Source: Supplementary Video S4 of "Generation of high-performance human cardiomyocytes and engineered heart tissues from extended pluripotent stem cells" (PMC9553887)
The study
The authors differentiate human extended pluripotent stem cells (EPSCs) into cardiomyocytes (CMs) by modulating Wnt signalling, and compare them with cardiomyocytes from ordinary induced pluripotent stem cells (iPSCs), as cell layers, as engineered heart tissues (EHTs) and after grafting into rat hearts.

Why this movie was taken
It is part of the comparison of EHTs made from the two cell sources. Cardiomyocytes were cast with hydrogel into bundles and cultured for 2 weeks (day 14) before recording. The images appear to be transmitted light, with no fluorescent marker. The two conditions seem to be shown one after the other: the file opens on a title card reading "IPSC-CM Bundle Cultured for 14 Day", and the last frame is labelled "EPSC-CM BUNDLE". The human line is probably WTC (iPSCs and EPSCs converted from them), but this is not stated for this movie. No pacing or drug is mentioned for it. Frame interval, playback speed and scale are not given; some frames are repeats.

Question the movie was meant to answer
How do 2-week bundles made from iPSC-CMs and EPSC-CMs compare in width and in any contractile activity?

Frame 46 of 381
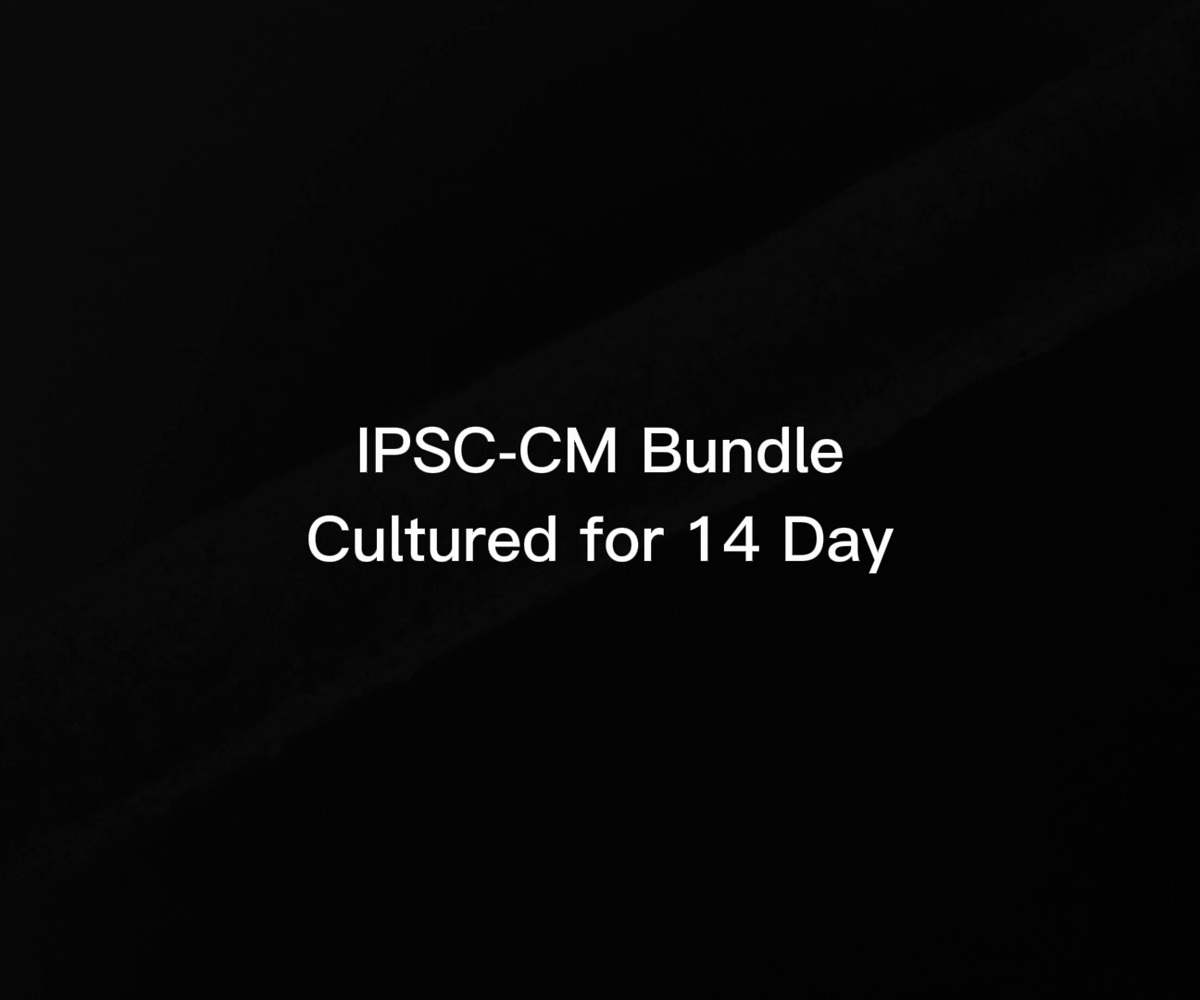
The tissue is an engineered heart bundle: human iPSC-derived cardiomyocytes cast in hydrogel and cultured for 14 days. In such tissues generally, the cells spread, grip the matrix through integrins and pull on it, so the gel compacts into a cord, and anchored ends, if present, hold it under tension that aligns cells and myofibrils. Cadherin junctions pass on force and gap junctions pass on current, so the cells can fire as one syncytium. Each action potential lets calcium in through L-type channels, ryanodine receptors release more, and sarcomeres shorten until SERCA and the Na/Ca exchanger clear it. Immature stem cell-derived cardiomyocytes often pace themselves, so any beating here would probably be spontaneous. The movie sets this bundle against one made from EPSC-CMs. Width reflects both how many cells survive and how far they compact the gel, so width alone cannot rank them, and motion also depends on load and stiffness.

The iPSC-CM bundle is only just visible behind its title, as a continuous, roughly straight strap with near-parallel edges, which suggests the cells and gel have held together as one cohesive tissue. Cell alignment cannot be resolved in this dim fade, and one frame cannot show whether the bundle is beating or resting.

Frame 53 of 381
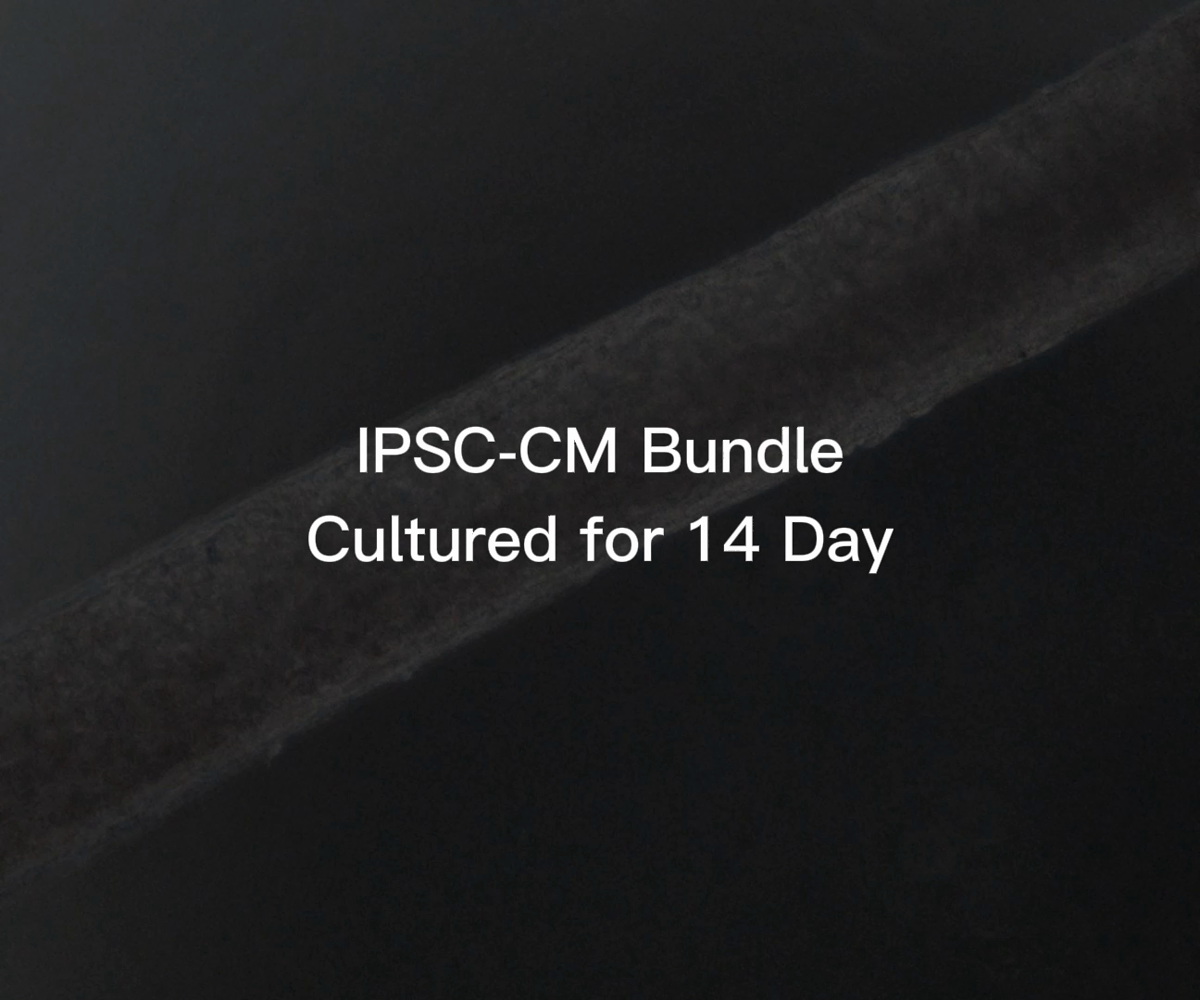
The iPSC-CM bundle shows no clear contraction over this short interval: its two margins keep their course while the fade lifts. A resting phase between beats, a contraction too small to resolve, or a quiescent tissue would all fit, and the fade itself could hide slight shortening.

The cells and gel now clearly form one compact cord, with no visible gaps or necking along the stretch in view, so the tissue has remodelled without breaking. Its middle transmits less light than the lower margin, probably because the light path through cells and matrix is longer there. Faint streaks near the margins run roughly along the cord, which would fit cells or fibres aligned by lengthwise tension, but sarcomeres and individual myocytes are not resolved, so alignment of the contractile machinery remains a guess.

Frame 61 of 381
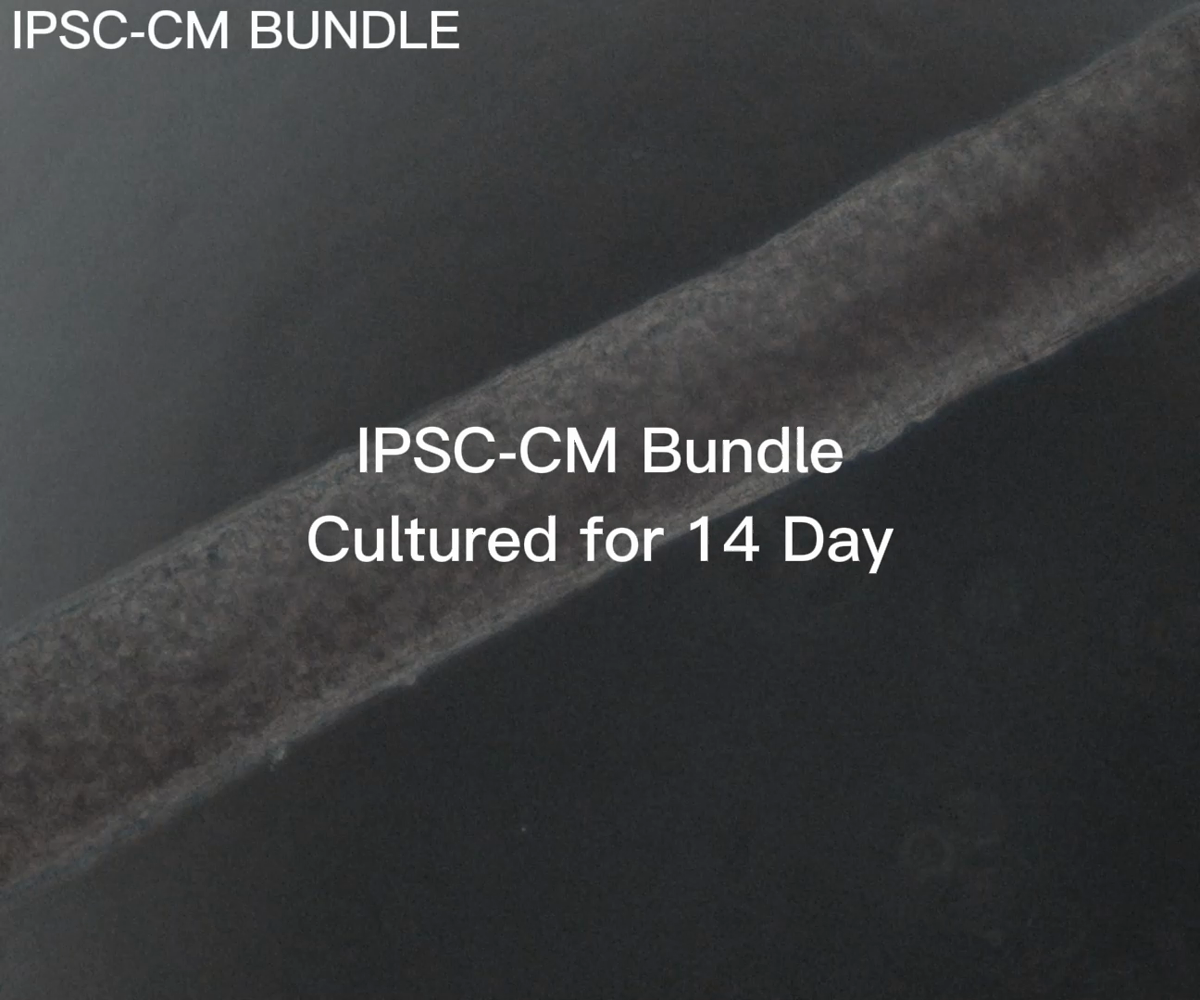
The iPSC-CM bundle contracts while the fade lifts. After lying still, its small tufts and the mottling around them shift within about three frames by roughly a twentieth of the cord's width, sideways toward the tufted side and lengthwise away from the larger tuft, and by the current frame they have come partly back. Rings of debris in the medium stay put, so the tissue itself moves. The abrupt start and slower return fit an action potential spreading through coupled myocytes, with calcium release driving cross-bridges and calcium removal plus matrix recoil reversing the motion. With no pacing mentioned, the beat is probably spontaneous. The displacement is small, which could mean weak contraction or a nearly isometric load on anchored ends.

The clearer view shows a finely mottled interior and a paler rim with lengthwise streaks. The mottling probably comes from densely packed cells and matrix scattering light, while the rim may hold elongated cells where tension is guided along the free surface. Cell type cannot be told here without a marker.

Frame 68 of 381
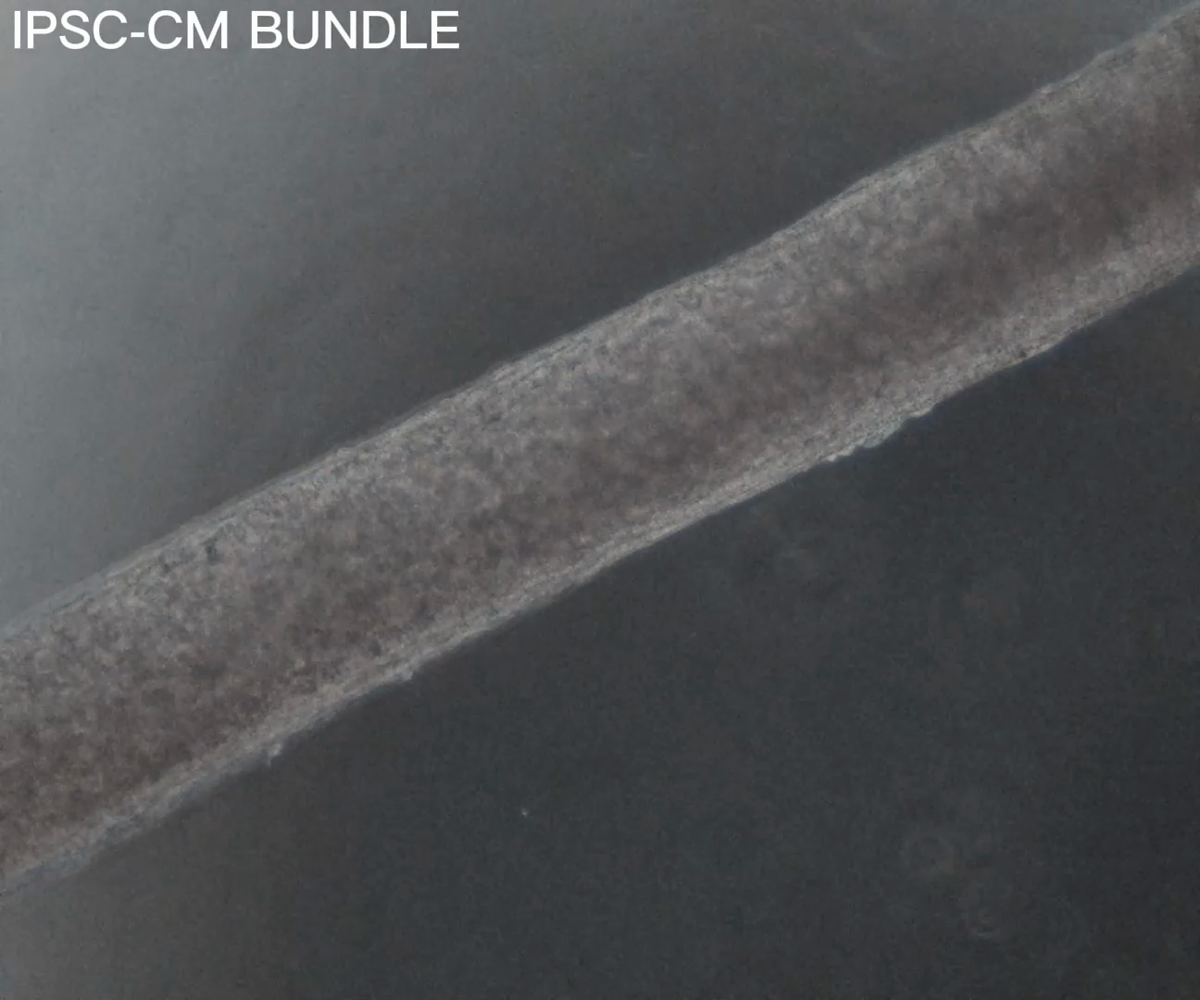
The iPSC-CM bundle finishes its beat and relaxes. The tufts and mottling do not simply return: in one step they swing lengthwise past their resting place, toward the larger tuft, by about three percent of the cord's width, then settle over the next few frames and hold still. Debris rings in the medium stay put. A two-way swing of this kind would arise if stretches on either side of the segment relax at slightly different times or bear different loads; calcium removal and cross-bridge detachment probably drive the settling.

The middle stretch, now clear of the title, shows a cohesive structure: both margins are continuous and no segment is locally pinched. This suggests that cells have compacted the gel fairly evenly along the visible length, since patchy cell loss or uneven pulling would probably leave necks or thin spots. Measured square to its axis, the cord spans nearly a fifth of the field's width, a resting baseline for the EPSC-CM bundle if both were filmed at the same magnification. Lengthwise streaks along both margins continue to fit alignment by tension, but the core's texture shows no clear orientation, so alignment may be stronger near the surface or simply hidden by scattering deeper in.

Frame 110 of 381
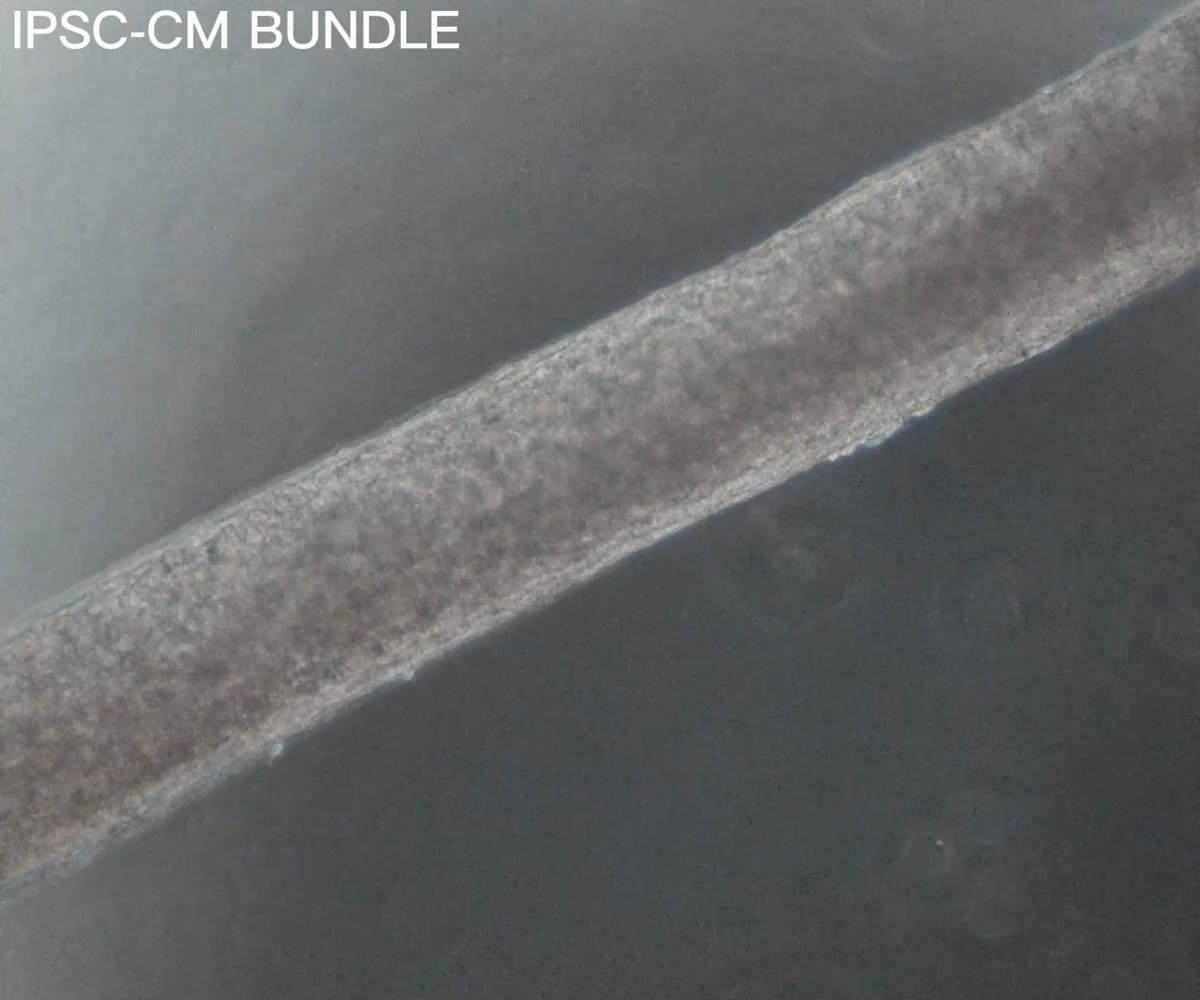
The iPSC-CM bundle beats twice more, near frames 78 and 101, and rests completely in between. Both beats repeat the earlier pattern: the segment moves within two or three frames toward the tufted side and away from the larger tuft, by about a twentieth of the cord's width, swings past rest toward the larger tuft, and settles within roughly ten frames. The debris rings do not move, so stage or medium disturbance is excluded.

The onsets fall 21 to 23 frames apart and the path is nearly the same each time, which favours regular spontaneous pacemaking with a fixed order of activation or relaxation, since no pacing is mentioned. The small-tuft stretch shifts sideways farther and sooner than the stretch near the larger tuft, so the cord bends rather than translating as a block.

Just after peak displacement in the beat at 101, the visible segment is about 0.3 percent shorter and slightly under one percent thicker than at rest. Such small strain could reflect weak contraction, stiff matrix or anchors that nearly prevent shortening. Between beats the cord returns to the same resting width, nearly a fifth of the field.

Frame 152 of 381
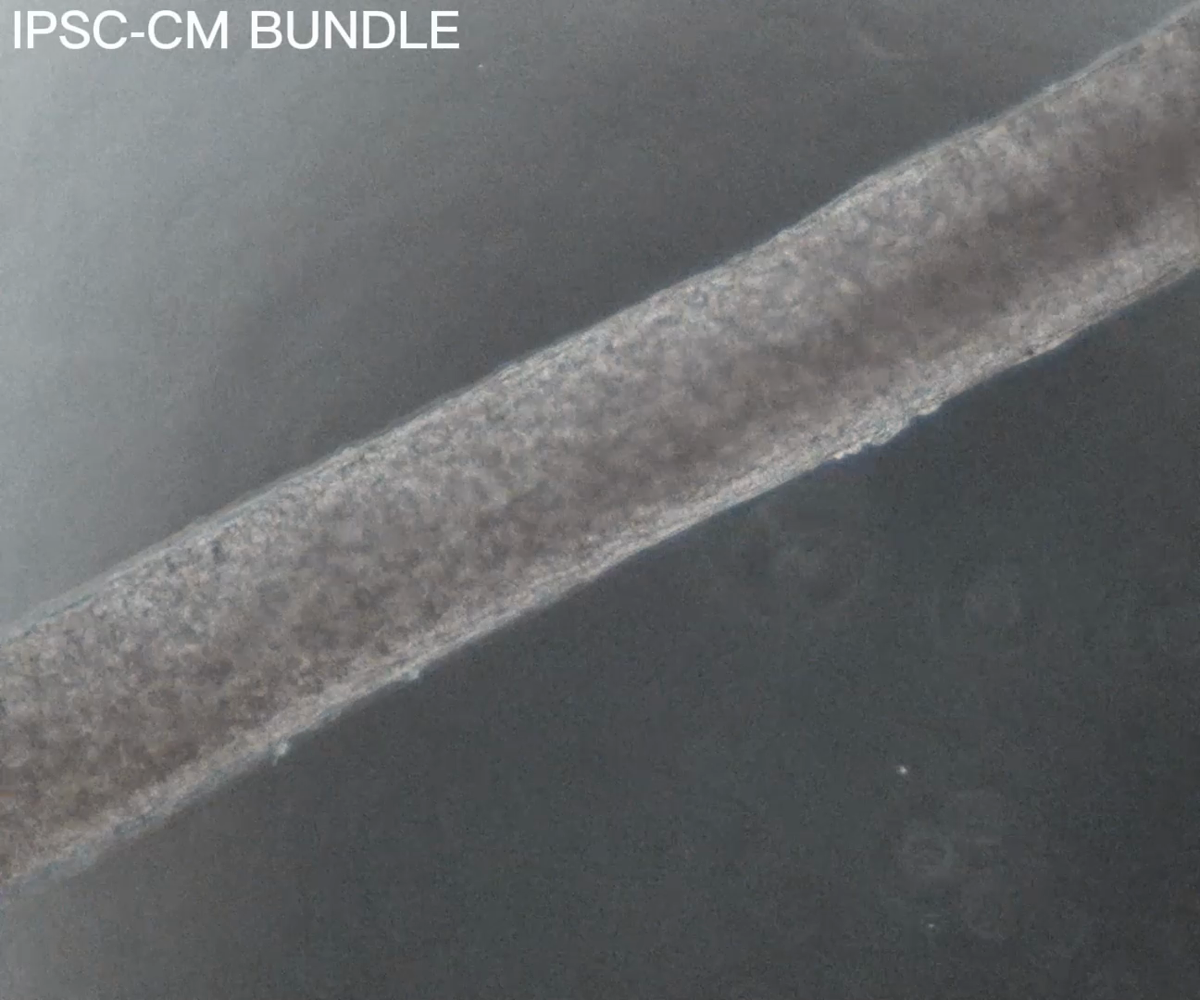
The iPSC-CM bundle beats twice more, near frames 124 and 146, keeping the spacing of about 23 frames, so it is beating rhythmically. Each time the segment bows toward the tufted side and away from the larger tuft, by about a twentieth of the cord's width, then swings the other way along the cord. The first beat settles to full rest; at the current frame the second is still in its return phase, displaced slightly toward the larger tuft. Debris rings stay in place throughout.

The near-identical path argues for one stable pacemaker and conduction sequence through the coupled myocytes, although site and speed of conduction cannot be read from this motion. The sideways shift reaches its peak a little later and is smaller around the larger tuft, which supports bending, perhaps because that stretch lies nearer an anchor or is stiffer, or because it activates later.

In both beats the segment shortens by only about 0.3 percent and thickens by slightly under one percent. That small strain could mean weak force or a nearly isometric load.

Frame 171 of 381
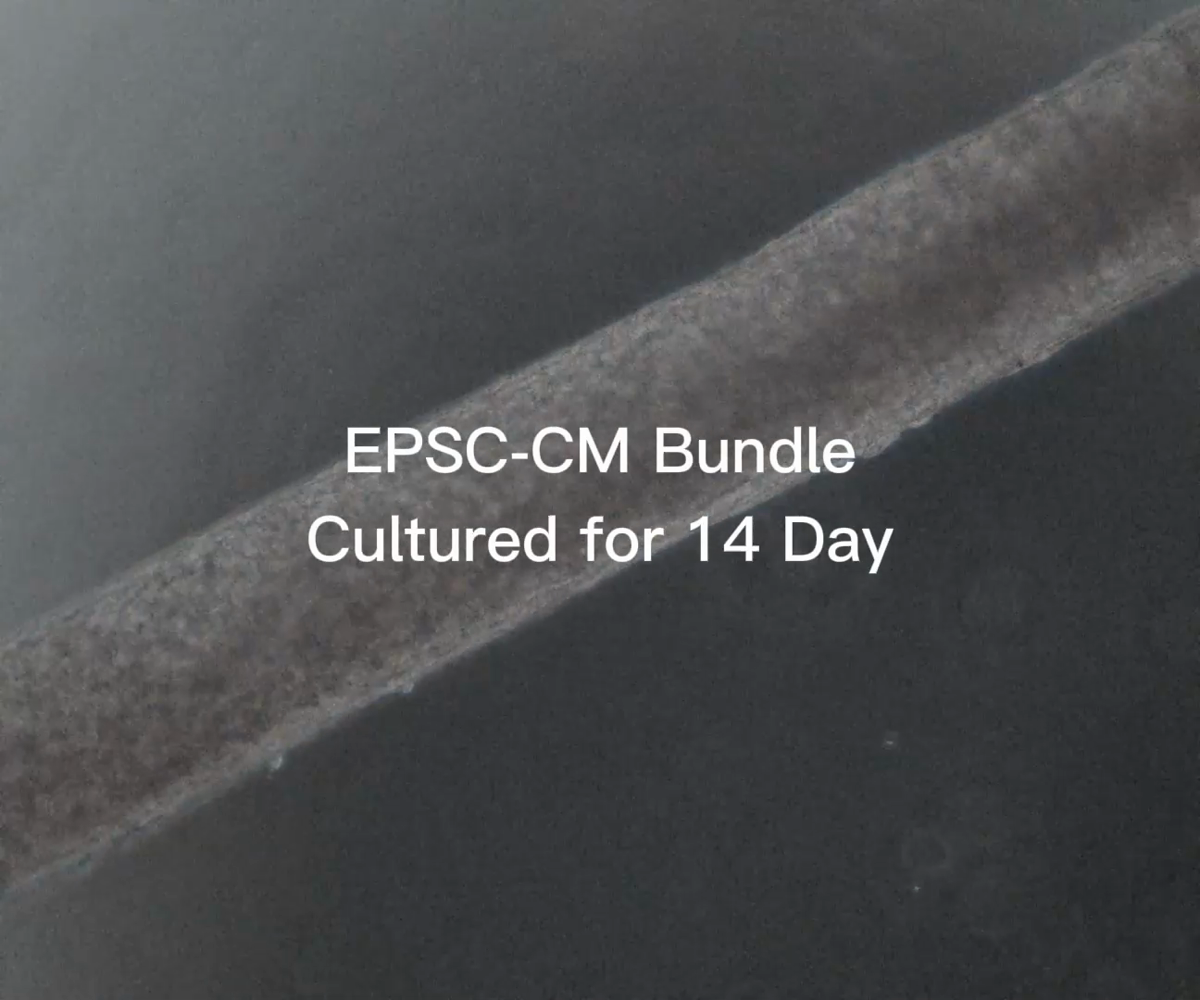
The iPSC-CM bundle is still the tissue in view: the same tufts and mottling persist beneath the EPSC-CM title, so nothing here describes the EPSC-derived tissue yet. It completes the previous relaxation within a few frames, rests, and then starts its next beat at about frame 169. By the current frame the small tufts and lower margin are displaced toward the tufted side by about a twentieth of the cord's width, as in each beat before.

The onset again comes about 23 frames after the last, so spontaneous rhythmic firing continues: pacemaking cells probably depolarise to threshold during the rest, and the action potential then releases calcium in the coupled myocytes and sets cross-bridges cycling.

Free particles in the medium drift slowly the other way, toward the bundle, which fits the tissue moving itself rather than being carried by a stage jolt or by flow. The fade dims the margins, but the displacement stands well above the jitter; its return is not yet seen. Force remains unknown.

